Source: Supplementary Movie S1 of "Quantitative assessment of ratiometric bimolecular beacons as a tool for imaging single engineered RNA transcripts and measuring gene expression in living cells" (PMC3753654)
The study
The authors test ratiometric bimolecular beacons (RBMBs), hairpin oligonucleotide probes whose CF640R reporter dye is quenched until the loop hybridizes to complementary RNA. An unquenched reference dye is also attached. Probes are delivered into cells by microporation.

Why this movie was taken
To view the probe in live cells. If Movie S1, these are human HT1080 fibrosarcoma cells stably expressing GFP RNA with 96 tandem probe-binding repeats in its 3'-UTR, given 0.8 µM RBMBs and filmed 1–5 h later. Single-panel greyscale widefield fluorescence, described as the CF640R reporter channel only, 60× objective, one focal plane, so objects can leave focus. No nuclear marker is shown. 150 frames, about 0.28 s apart, printed clock 0 to 42 s. Scale bar 20 µm.

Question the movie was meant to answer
What does the reporter signal look like in living cells, where is it, and does it change over the recording?

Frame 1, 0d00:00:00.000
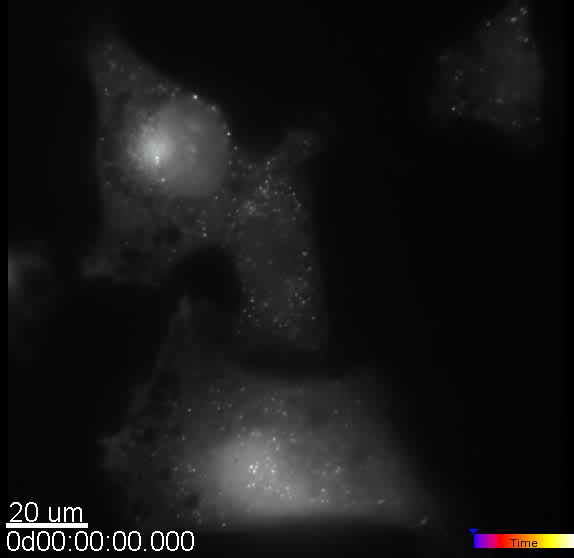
These are living cells, probably HT1080 fibrosarcoma cells, carrying an engineered GFP transcript whose 3'-UTR offers many copies of one probe-binding site. Such an mRNA is made in the nucleus, exported, and then moves through the cytoplasm by diffusion, with occasional motor transport or tethering known from other mRNAs. Each RBMB keeps its CF640R reporter quenched until its loop pairs with RNA; if the line has 96 repeats, many opened probes on one transcript should make a single molecule stand out as a diffraction-limited point. The recording tests whether such points exist, where they lie and how they move within seconds.

At the start, the cells already hold well over a hundred discrete reporter puncta, scattered through thin cytoplasm and out toward the cell margins, as expected for exported mRNA. They differ in brightness, perhaps through probe occupancy, focus or clustering. Probe trapped in endosomes or lysosomes could look similar, especially in the bright cluster beside the smooth round domain, probably the nucleus, of the upper left cell. That domain glows about twice as strongly as the surrounding cytoplasm, so it may hold opened or degraded probe, although greater thickness there would also add light. The diffuse glow differs between cells, suggesting unequal probe loading or thickness. One frame cannot show motion.

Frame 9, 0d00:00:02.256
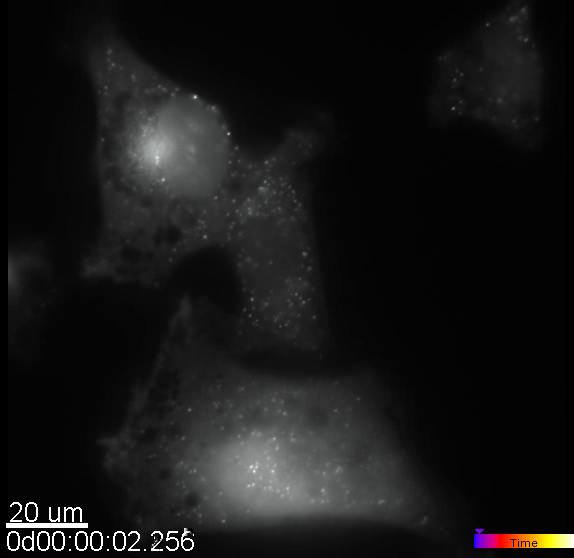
Most reporter puncta hold their places over these 2.3 s, so much of the probe-bearing material is moving slowly or is confined. The bright points along the upper left cell's margin, its juxtanuclear cluster and the bright group over the lower cell's centre keep nearly the same arrangement, and about nine in ten puncta that can be followed shift by less than 0.5 µm. That alone does not prove binding. Cytoplasmic RNAs in mammalian cells have reported diffusion coefficients from 0.011 to 2.24 µm²/s, with 0.02-0.04 µm²/s for the mobile fraction of beacon-labelled GFP mRNA in HeLa cells (PMC5431543). At that slow rate, 0.4-0.6 µm would be typical here. Held mRNPs, slowly diffusing ones and probe in slow endosomes or lysosomes all remain possible. No long directed run is evident.

The diffuse reporter glow in the thin cytoplasm has begun to rise, and rounded probe-excluding spaces, probably vacuoles or other large organelles, start to stand out against it. First-frame compression exaggerates the change. Unbound probe may be losing its quenching, but the frames do not show why.

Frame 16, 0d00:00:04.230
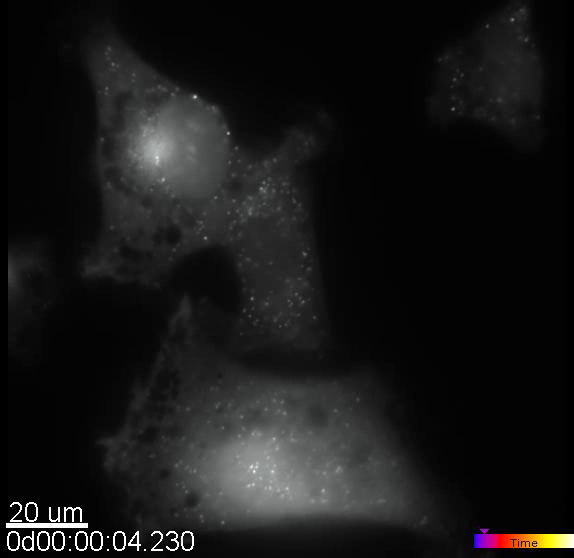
The reporter-bearing particles remain mostly confined over another 2 s, now about 4 s in all. The brightest points on the upper left cell's margin and in its juxtanuclear cluster stay put, and the bright group over the lower cell's thick centre keeps its general pattern. Dimmer puncta in the lower cell and in the thin cytoplasm beside the upper left cell shift slightly or fade in and out, without a shared direction. That suggests local jostling plus movement through the focal plane, rather than flow or cell migration. No clear motor-driven run appears.

This pattern probably reflects a mixture: mRNPs exploring small pockets of cytoplasm, and more firmly held particles that could be tethered mRNA or probe in vesicles. Mobility alone cannot separate these. Puncta over the lower cell's centre may lie above or below the nucleus, so they do not show nuclear RNA.

The diffuse glow keeps rising, by roughly 10% in the lower cell's thin cytoplasm, while the upper left cell's nuclear domain and juxtanuclear cluster hardly change. A uniform gain in display would have lifted them all, so the thin cytoplasm itself is gaining free reporter signal.

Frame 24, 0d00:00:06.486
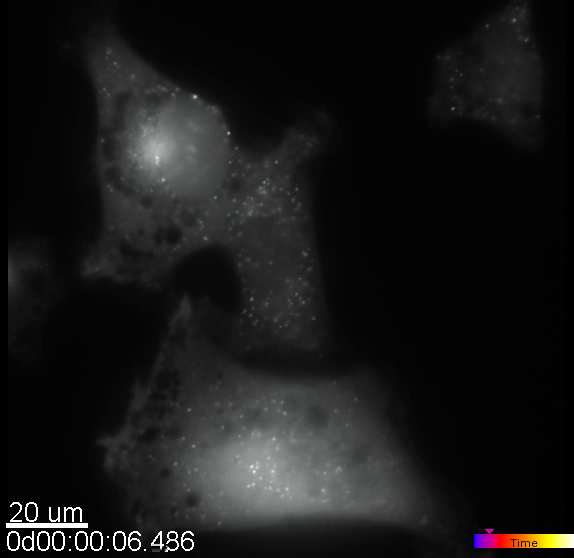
The reporter particles still behave as a confined population. Over 6.5 s, the bright points on the upper left cell's margin and the group over the lower cell's thick centre have not drifted noticeably farther from their starting places. Slow free diffusion should spread particles progressively, so this favours tethering or small cytoplasmic pockets for these bright ones, whether they are mRNPs or probe-filled vesicles. Dimmer puncta in the lower cell still shift locally and appear or fade, probably as more mobile particles cross the focal plane. None makes a sustained run.

The punctate region beside the upper left cell may be a separate, flatter cell rather than that cell's thin cytoplasm. Its puncta concentrate above and below a smoother, sparser zone, which could be its nucleus. That would fit mostly cytoplasmic RNA, but without a nuclear marker it remains a guess. The bright puncta keep their signal, as expected of stably hybridized probes, though trapped open probe would too.

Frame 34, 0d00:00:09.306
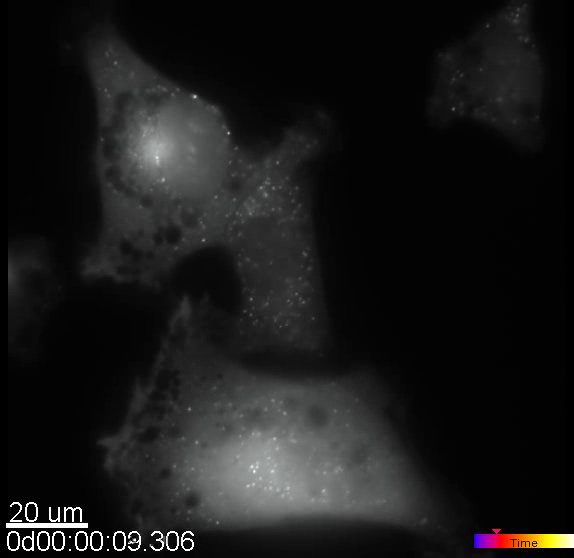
The cells still hold two behaviours side by side: firmly held reporter particles and others that jostle locally. Over these 2.8 s, the bright group over the lower cell's centre, the upper left cell's margin points and its juxtanuclear cluster keep their arrangement. Fainter puncta in the flat region beside the upper left cell and in the separate upper right cell rearrange by roughly a micrometre or less, and some dim or reappear. Displacements of that size fit slow mRNP diffusion within local pockets, but identities are hard to follow in the crowded areas, and some of the dimming is probably movement out of focus.

The vacuole-like spaces and cell edges stay put while these puncta shift, so the particles are moving through the cytoplasm rather than being carried by flow or cell migration. No sustained run suggests motor transport. The diffuse glow is now clearly higher than at the start, by about half in the thin cytoplasm of the lower and upper left cells but by much less over the lower cell's thick centre. Free probe is therefore becoming brighter, through loss of quenching or release from a store; the reporter alone cannot say whether any of it has bound RNA.

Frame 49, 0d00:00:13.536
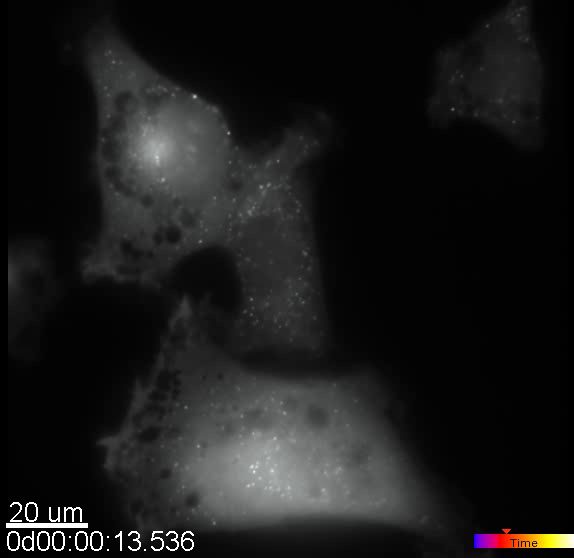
The reporter particles are still exploring small territories rather than travelling across the cells. Over these 4.2 s, isolated dim puncta at the left side of the lower cell, and one near the base of the upper left cell, move by about a micrometre or less. At the 0.02-0.04 µm²/s measured for mobile beacon-labelled mRNA in HeLa cells (PMC5431543), 0.6-0.8 µm would be typical, so these particles need no special restraint. The bright group over the lower cell's centre and the upper left cell's margin points keep their arrangement even now, at 13.5 s, which strengthens the case that they are held, as mRNA or as vesicle-trapped probe.

In the flat region, puncta continue to rearrange around the smoother central zone without filling it. That persistent exclusion fits a nucleus with mainly cytoplasmic RNA, though a thicker, out-of-focus centre remains possible. Some puncta there look fainter, probably through focus or compression, so this does not show probe release. The diffuse glow gains about another tenth in the lower cell's thin cytoplasm, so the rise continues while puncta gain nothing.

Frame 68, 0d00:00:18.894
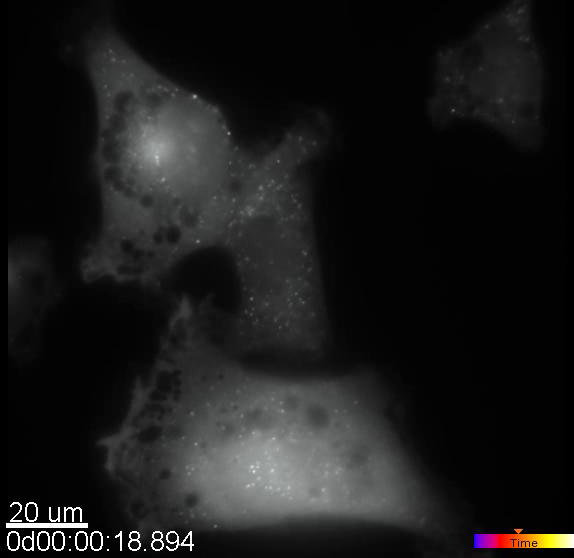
At least one reporter particle now roams as a freely moving mRNP would. The isolated punctum near the left side of the lower cell, which kept within about half a micrometre over the first 9 s, shifts by about 2.1 µm over these 5.4 s. At 0.02-0.04 µm²/s a typical displacement would be 0.7-0.9 µm, so this is a fast excursion, though well inside the range reported for cytoplasmic RNA. It moves in small, uneven steps, none above about half a micrometre, rather than a steady run. Diffusion explains it better than a motor, although slow transport cannot be excluded.

The held population persists nearby. The bright group over the lower cell's centre and the upper left cell's margin points keep their arrangement, and the punctum at that cell's base shifts less than a micrometre. Because neighbouring vacuole-like spaces stay fixed while the isolated punctum moves, its motion is its own. This mobility spectrum fits a mixture of free and tethered mRNPs, with some vesicle-trapped probe still possible.

The rise in diffuse glow is slowing, while the upper left cell's juxtanuclear cluster has begun to fade.

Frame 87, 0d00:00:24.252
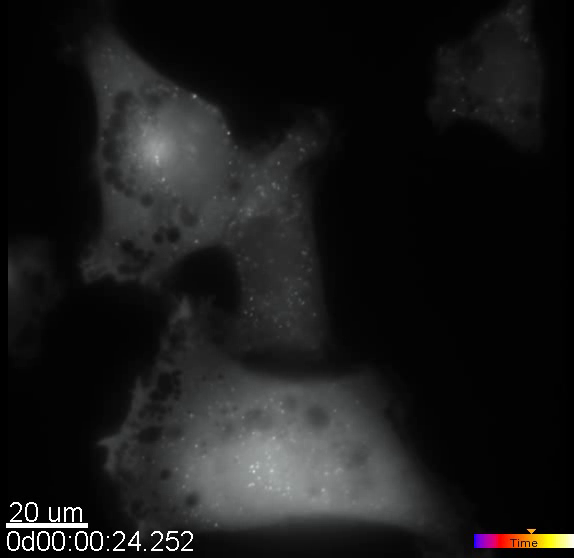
The flat cell's reporter particles keep mixing within their own cytoplasm while held particles elsewhere stay put, so the two mobility classes persist to 24 s. Puncta above the smooth central zone regroup within about 1-2 µm, without a shared direction or sustained run, as expected of mRNPs diffusing through crowded cytoplasm. The lower cell's bright group and the upper left cell's margin points barely move.

The smooth zone keeps a distinct upper border and a weaker glow than the cytoplasm above it, though about the same as below it. A thick centre should glow more than its surroundings, so a nucleus is likelier. RBMBs are built to favour nuclear export (PMC3893274), so few puncta there may reflect scarce probe as well as scarce RNA, weakening my earlier reading of mainly cytoplasmic RNA.

The diffuse glow stops rising by about 21 s, and in some regions earlier. Meanwhile the upper left margin points have lost about a quarter to a third of their starting contrast without moving. Bleaching probably now competes with whatever raised the glow; focus drift could contribute, and probe loss cannot be excluded. One vacuole-like space near the upper left cell's base becomes better defined, perhaps by shifting in depth.

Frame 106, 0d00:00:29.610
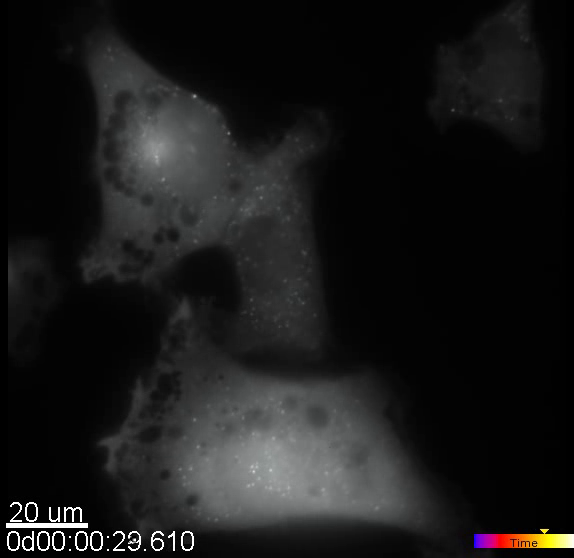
The reporter particles in the lower cell keep moving individually, and one seems to alternate between wandering and pausing. Beside the vacuole-like spaces, probably the same isolated punctum shifts by 1-1.5 µm and brightens by about 27 s, then stays almost in place for the next 2.5 s. The brightening probably reflects movement into focus rather than more probes opening. A pause after a small step could be an mRNP briefly binding cytoskeleton or ER, but diffusion alone can also produce short stationary stretches.

Fainter puncta along that cell's left side regroup within a micrometre or so, again without a common direction or fast run. The bright central group keeps its overall pattern, with small internal shifts at most, and the upper left cell's margin points and one bright particle in the upper right cell remain held.

Puncta above the flat cell's probable nucleus look dimmer, in line with slight bleaching or defocus, while the probable nucleus itself stays sparse.

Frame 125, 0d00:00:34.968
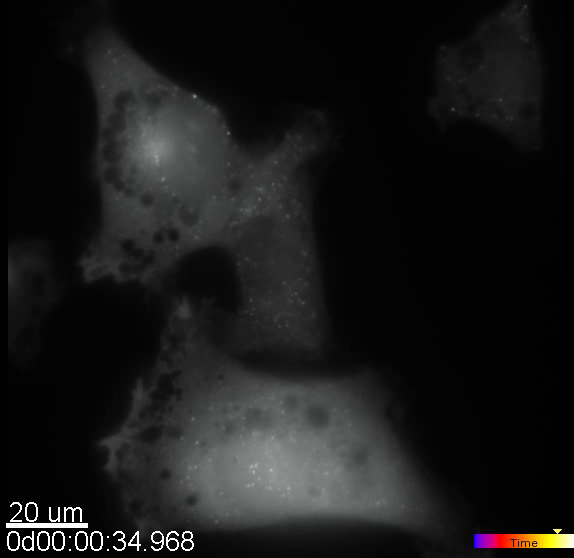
The held particles now provide the stronger evidence: at 35 s the upper left cell's margin points, the upper right cell's brightest particle and the brightest points over the lower cell's centre remain within about 0.5 µm of their starting positions. Even diffusion at only 0.02 µm²/s would carry a particle about 1.7 µm in that time, so these are effectively about tenfold slower. They are probably anchored or caged, either as mRNPs on cytoskeleton or ER, or as probe in immobile vesicles. Immobile RNAs are common in related work: 12-35% of beacon-labelled GFP mRNAs in HeLa cytoplasm (PMC5431543).

The lower cell's fainter left-side puncta keep rearranging, with no clear sustained run. The isolated punctum wanders up to 0.9 µm and returns most of the way, so its earlier pause was temporary and needs no stable binding. A few faint points become visible along the upper right cell's left side, probably by entering focus. Some flat-cell puncta dim further, consistent with bleaching or defocus, while its probable nucleus stays sparse. The diffuse glow is now slowly falling. A round vacuole-like space near the upper left cell's base covers over a third less area than at 9 s, so it is shrinking or shifting in depth.

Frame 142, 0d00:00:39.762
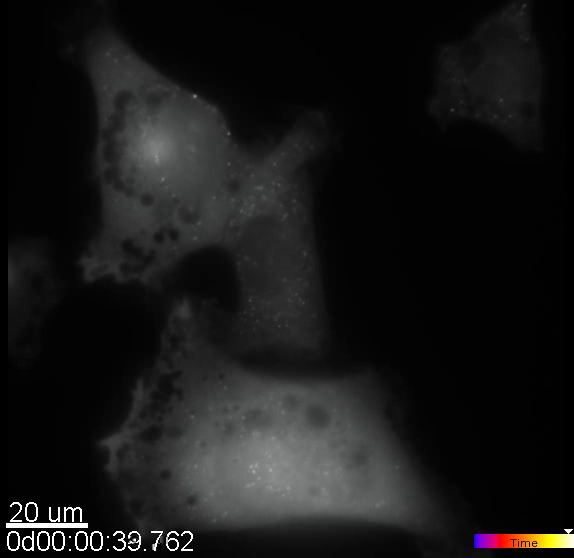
The lower cell shows particles exchanging through the focal plane while its held population persists. A small pair of reporter puncta near its lower right edge is faint at 35 s, stands out by about 37 s and is still there at 39.8 s, while several puncta on its left side fade over the same interval. Opposite changes within one cell argue against bleaching alone and against a uniform focus shift. Particles probably move in depth, though slight tilt or new probe binding cannot be excluded. One vacuole-like space near the lower left edge also becomes less distinct, so organelles there may be shifting in depth too.

The central group, the upper left cell's margin points and the upper right cell's brightest particle stay in place, extending their anchoring or caging to nearly 40 s. Flat-cell puncta still rearrange locally around the sparse probable nucleus. No sustained motor-like run appears. The diffuse glow falls in every cell over these 4.8 s, and held puncta dim with it. That fits bleaching of dye that is already open, now outweighing any further unquenching.

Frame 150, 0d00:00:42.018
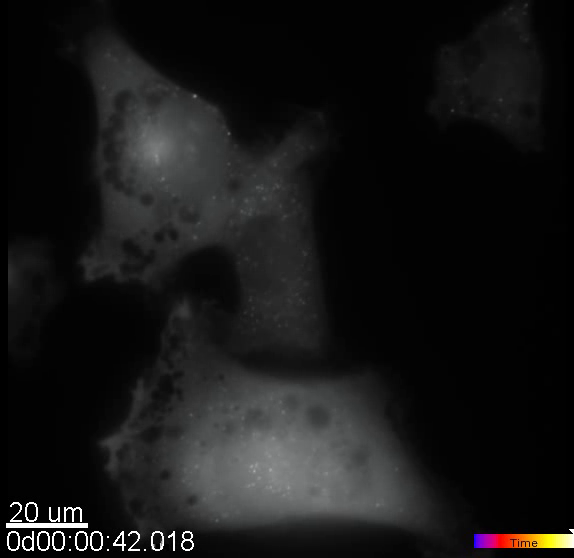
The cells end the recording with discrete reporter puncta, but with a changed balance between puncta and diffuse signal. The lower cell's central group, the upper left cell's margin points and the upper right cell's brightest particle hold their places, so their anchoring or caging now spans 42 s. Puncta followed to the end have lost about half their contrast, whereas the thin cytoplasm of the lower and upper left cells still glows roughly one and a half times as strongly as at the start. Around the held particles, mobile ones keep exchanging. The pair near the lower cell's lower right edge is reduced to one clear punctum within about a second, probably because its partner moved in depth or too close to be resolved. Flat-cell puncta reshuffle locally while the probable nucleus stays sparse.

Together this fits mRNPs that diffuse slowly or are tethered in cytoplasm, with no clear motor-driven run. Continued illumination probably both unquenches unbound probe and bleaches dye, so puncta sink into a brighter background. Mobility and position cannot exclude vesicle-trapped probe. Cells lacking the target repeats, or FISH against the same transcript, would test that.

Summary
In this system, probes should open on a repeat-bearing transcript and make it a bright punctum. The cells, probably HT1080, already hold well over a hundred reporter puncta at 0 s, most clearly in cytoplasm and near cell margins. Two mobility classes persist to 42 s. Most puncta that can be followed throughout end within 1 µm of their start, and upper-left margin points, the upper right cell's brightest particle and bright points over the lower cell's centre stay within about 0.5 µm, so they are probably anchored or caged. Fainter puncta wander locally; one isolated particle moved about 2.1 µm between 13.5 and 18.9 s and behaves overall like slow diffusion at 0.05-0.06 µm²/s, within the range published for cytoplasmic RNA (PMC5431543). No sustained motor-like run appears, although the same probe design in HT1080 cells has shown runs averaging 1.5 µm/s and 7 µm (PMC3893274).

The diffuse reporter signal rises and then falls. It gains about 60-80% in the thin cytoplasm of the lower and upper left cells by about 21 s, but only about 20% over the lower cell's thick centre, and it declines in every cell by 42 s. Held puncta meanwhile lose about half their contrast in place.

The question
The movie answers this partly. The reporter appears as discrete puncta over a diffuse cellular glow, from 0 to 42 s. Puncta occupy cytoplasm and margins and are sparse in the flat cell's probable nucleus; those over thick centres cannot be assigned to a compartment. The signal changes: the 13.5 and 18.9 s frames show local particle movement, 0 versus about 20 s shows brighter diffuse glow, and 42 s shows dimmer puncta, probably mainly through bleaching. The movie cannot show that each punctum is one RNA, because it has no target-free control, FISH or vesicle marker. The probe's developers report no spots in cells whose GFP RNA lacks the repeats (PMC3893274), which favours RNA for the typical punctum.

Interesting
First, the glow rises unevenly. Thin cytoplasm gains most; the flat and upper right cells gain less, roughly 20-40%; the upper left cell's nuclear domain gains almost nothing, and its juxtanuclear cluster only fades. That argues against a uniform display change. A similar diffuse rise occurs in several rounder cells in another recording from the study, so it is not peculiar to this field. Light may damage the quencher of unbound probe, while regions already rich in open probe mainly bleach; release of trapped probe is an alternative. I am confident of the rise, unsure of its cause. Compare light doses, and include the reference dye.

Second, rounded probe-excluding spaces cluster near the left margins of the upper left and lower cells and stand out more by 18.9 s, largely because the cytoplasm around them brightens. One near the upper left cell's base loses over a third of its area after about 9 s, through shrinkage or a shift in depth. They could be macropinosomes or swollen vacuoles, perhaps stressed by microporation or light. Their presence is clear, their identity is not. Dextran uptake and unporated controls would help.

Third, the upper left cell keeps a bright juxtanuclear cluster, about 30% dimmer by the end, beside a nuclear domain that starts about twice as bright as its cytoplasm and ends only slightly brighter. Lysosomes or centrosome-associated vesicles holding opened or degraded probe, plus some nuclear probe, would fit, although RNA clustering and cell thickness are possible. Confidence is low. LysoTracker, a nuclear dye and FISH would separate these.

